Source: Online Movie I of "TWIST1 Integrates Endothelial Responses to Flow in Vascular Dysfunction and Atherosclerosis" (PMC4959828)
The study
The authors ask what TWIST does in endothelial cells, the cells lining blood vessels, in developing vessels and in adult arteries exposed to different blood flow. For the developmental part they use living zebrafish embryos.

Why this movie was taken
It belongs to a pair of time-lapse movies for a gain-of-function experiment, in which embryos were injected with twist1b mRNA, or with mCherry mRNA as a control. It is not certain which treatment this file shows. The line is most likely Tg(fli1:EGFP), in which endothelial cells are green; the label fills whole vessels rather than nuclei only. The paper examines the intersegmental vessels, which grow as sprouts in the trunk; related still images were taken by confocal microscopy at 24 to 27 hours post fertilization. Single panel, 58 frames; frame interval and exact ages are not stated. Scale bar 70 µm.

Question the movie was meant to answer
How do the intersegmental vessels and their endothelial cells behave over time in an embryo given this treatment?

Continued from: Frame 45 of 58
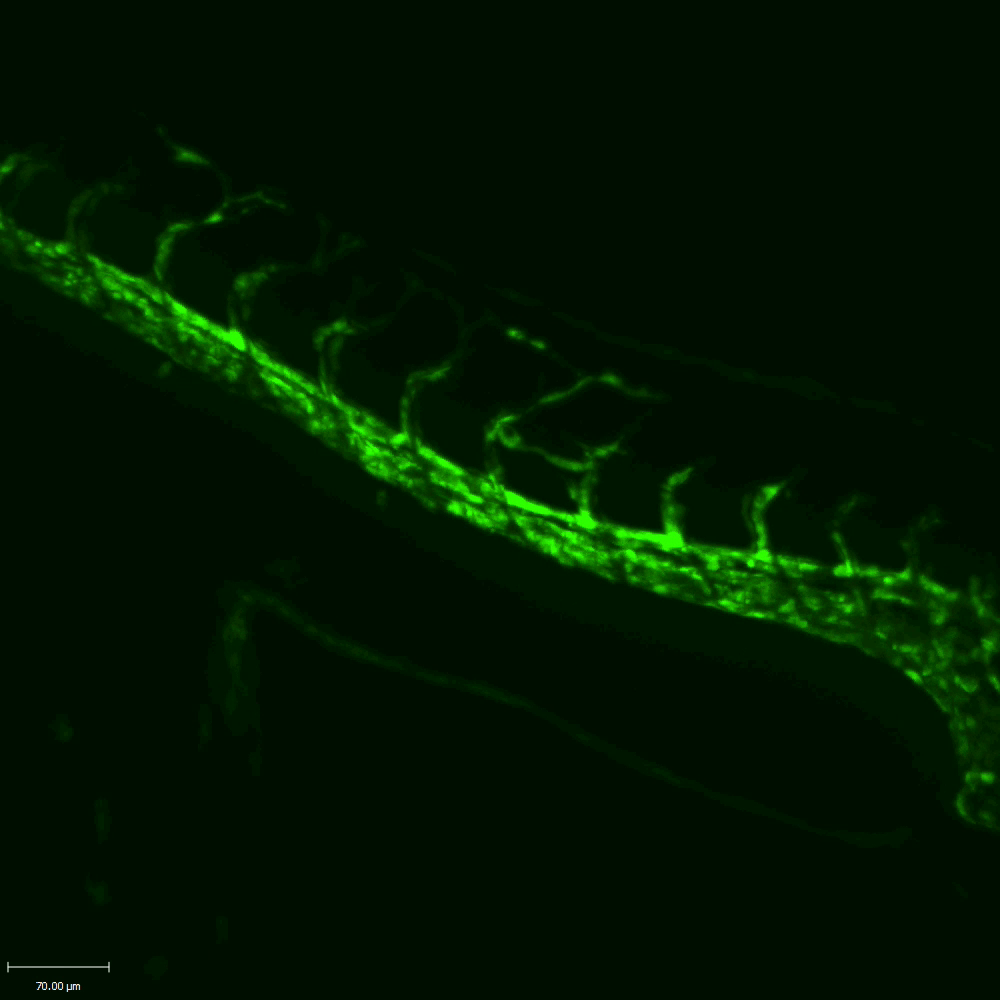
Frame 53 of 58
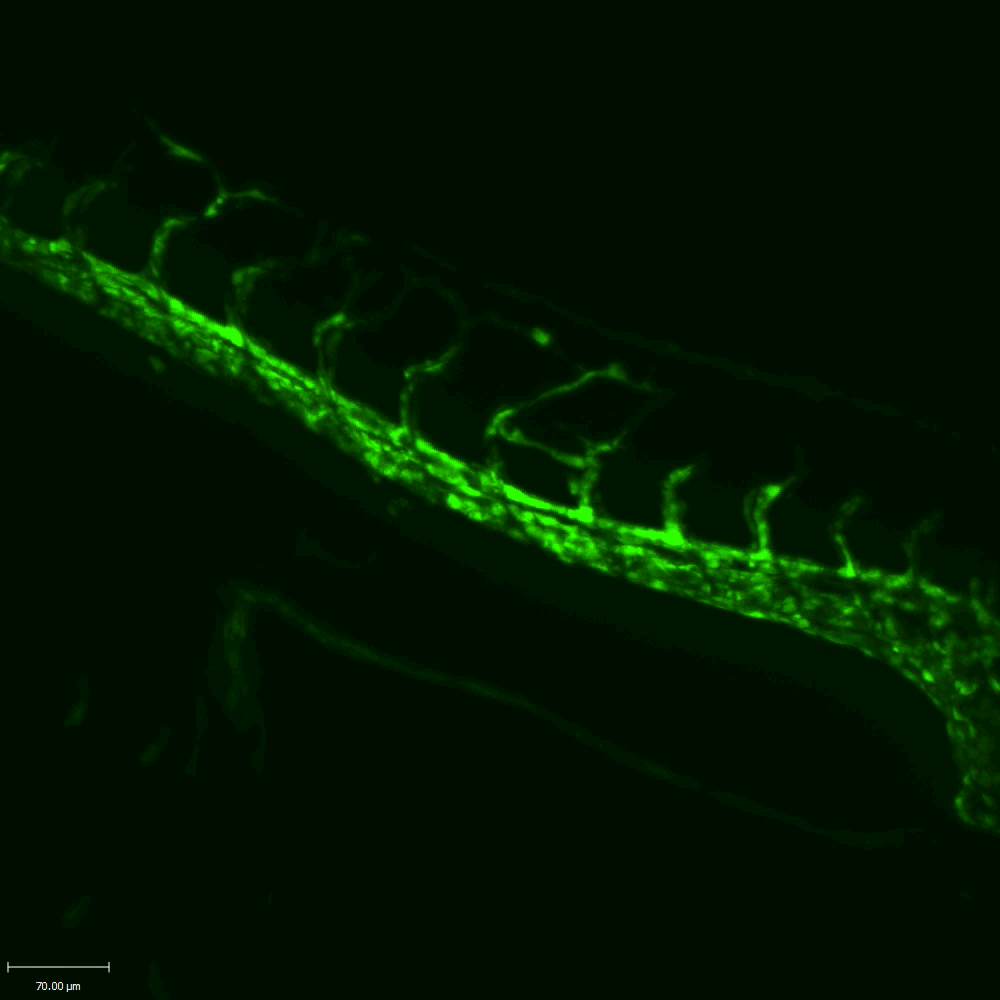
The endothelial cells around the mid-trunk are closing a loop. A thin process rises from the sprout tailward of the hooked cell and meets, or nearly meets, the tip of the spindle extending toward it. With the persistent low link, this gives the two sprouts two apparent connections, one near the level where the dorsal vessel normally forms; depth overlap remains possible. Headward, the last faint gap in the arch fills, and the next sprout's clearer dorsal branch nearly reaches its own headward neighbour.

The dorsal fragment's two spots draw back together into one compact body at the tailward end, so the division I suggested now looks unlikely. Cytoplasm flowing within a single contracting cell fits better, although rounding for a later division is possible. Faint strands on both sides seem to hold it between its neighbours.

The hook's arms stay about 15 µm apart around a dark centre that neither closes nor enlarges, so there is no sign of an expanding lumen. Near the head, the S-shaped strand's neck brightens where the side process joins, suggesting a strengthened branch point. Toward the tail, one sprout sends up a thin tip by about 15 µm. Sprout stalks otherwise hold steady.

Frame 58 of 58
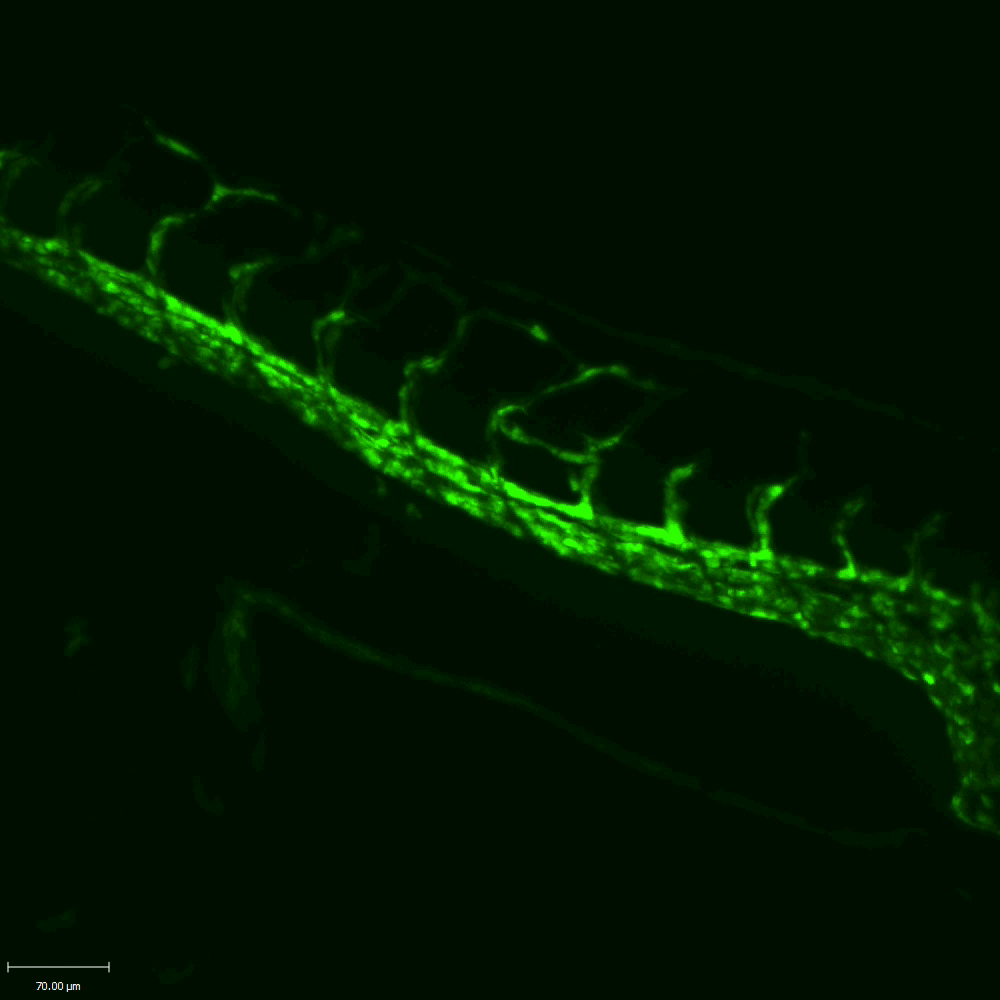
The endothelial cells at mid-trunk are consolidating a dorsal chain. The compact fragment's headward strand, already unbroken but thin, thickens along its course to the arched sprout. Its other side stays thinly connected to the spindle above the hooked cell. The fragment thus appears to bridge neighbouring sprouts, probably as a cell held by contacts at both ends. It stays about 15 µm long without splitting, so rounding for division is still unproven, and overlap at different depths is not excluded.

The low link and dorsal loop persist, as does the S-shaped strand toward the head. One tailward sprout raises its thin tip a further 10–15 µm, while the other young sprouts stay short. Thus the dorsal vessel is assembling patchily, with no evident open lumen.

Probable macrophages still roam the yolk side. The low cross-link and dorsal joins have no counterpart in the paired embryo, where thin tips rise one by one and no neighbours visibly join by the end. Disturbed guidance or an earlier start could explain this, but I do not know which embryo received twist1b, so I cannot attribute it.

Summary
Endothelial cells build the trunk's segmental vessels by sprouting from the dorsal aorta. In normal zebrafish embryos, VEGF-guided tip cells lead, stalk cells follow, and neighbouring tips join into the dorsal longitudinal vessel by about 32 hours (PMC6499541). At frame 1 this EGFP-labelled embryo already has one sprout per segment, longer toward the head. Through frame 13 thin tip processes probe and rise slightly, apart from a reversible twitch at frame 11. By frame 21 a headward sprout reaches up to a lone spindle as an S-shaped strand, and a bulky mid-trunk cell reaches the next sprout unusually low. By frame 29 thin tip processes extend while stalks hold position. An apparent arch nearly joins two tips by frame 45, and a dorsal fragment is linked to neighbours on both sides. By frame 53 the arch and a dorsal loop look closed, and by frame 58 the fragment's headward strand thickens. Tailward sprouts extend slowly and remain unjoined. The dorsal vessel is patchy, without an evident lumen. Probable macrophages roam the yolk side throughout. Real times are unknown.

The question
The movie answers this partly. It shows that the endothelial cells keep sprouting and connecting, but unevenly: stalks barely lengthen, thin tip processes extend throughout, and some cell bodies sit beyond the sprouts on dim or undetected necks (frames 1–21). One low cross-link persists from frame 20 to 58, and dorsal links form patchily (frames 44–58). I saw no convincing division, but nuclei are unlabelled. The paired embryo has similar sprouts at its start, but over as many frames its tips only rise one by one, with no cross-link and no joined neighbours. It too shows dorsal pieces that first look detached and then gain a neck, so apparent separation alone is weak evidence of lost cohesion. The clearer difference is in linking. It could reflect altered guidance, faster progress, a different starting age or natural variation. With one embryo each, and the treatment and frame interval unknown, none of this can be assigned to twist1b.

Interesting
1. The low cross-link forms by frame 20 and outlasts the hook's changes in shape. It could be a misplaced anastomosis, perhaps from weakened semaphorin–plexin signalling: zebrafish lacking Plexind1 form excess sprouts that interconnect ectopically (PMC6499541). Its persistence argues against poor adhesion, since contacts repeatedly touch and retract when VE-cadherin is depleted (PMC2685470). I am fairly sure it persists, less sure it is a true junction. VE-cadherin or ZO-1 imaging at higher depth resolution would tell, as would following it for later blood flow or pruning.

2. The dorsal fragment is tied to a spindle by a dim strand at frame 1. The strand fades near frames 13–17 and returns. The fragment's cytoplasm beads into two spots and merges, twice (frames 12–33 and 44–51), before it sits compactly between neighbours. One tethered cell that moves its contents back and forth fits best; I am fairly sure it did not divide. Nuclear and membrane reporters in mosaically labelled cells would test this.

3. The segmental roots spread apart: the trunk aorta lengthens by about 5–7% from frame 1 to 58, while the yolk's ventral outline stays nearly fixed. The paired embryo's aorta lengthens by about 6%, so this is probably ordinary axial growth or straightening, shared by both embryos, and it may pull on sprouts. I am fairly confident. Tracking somite boundaries in three dimensions alongside cell shapes would test it.

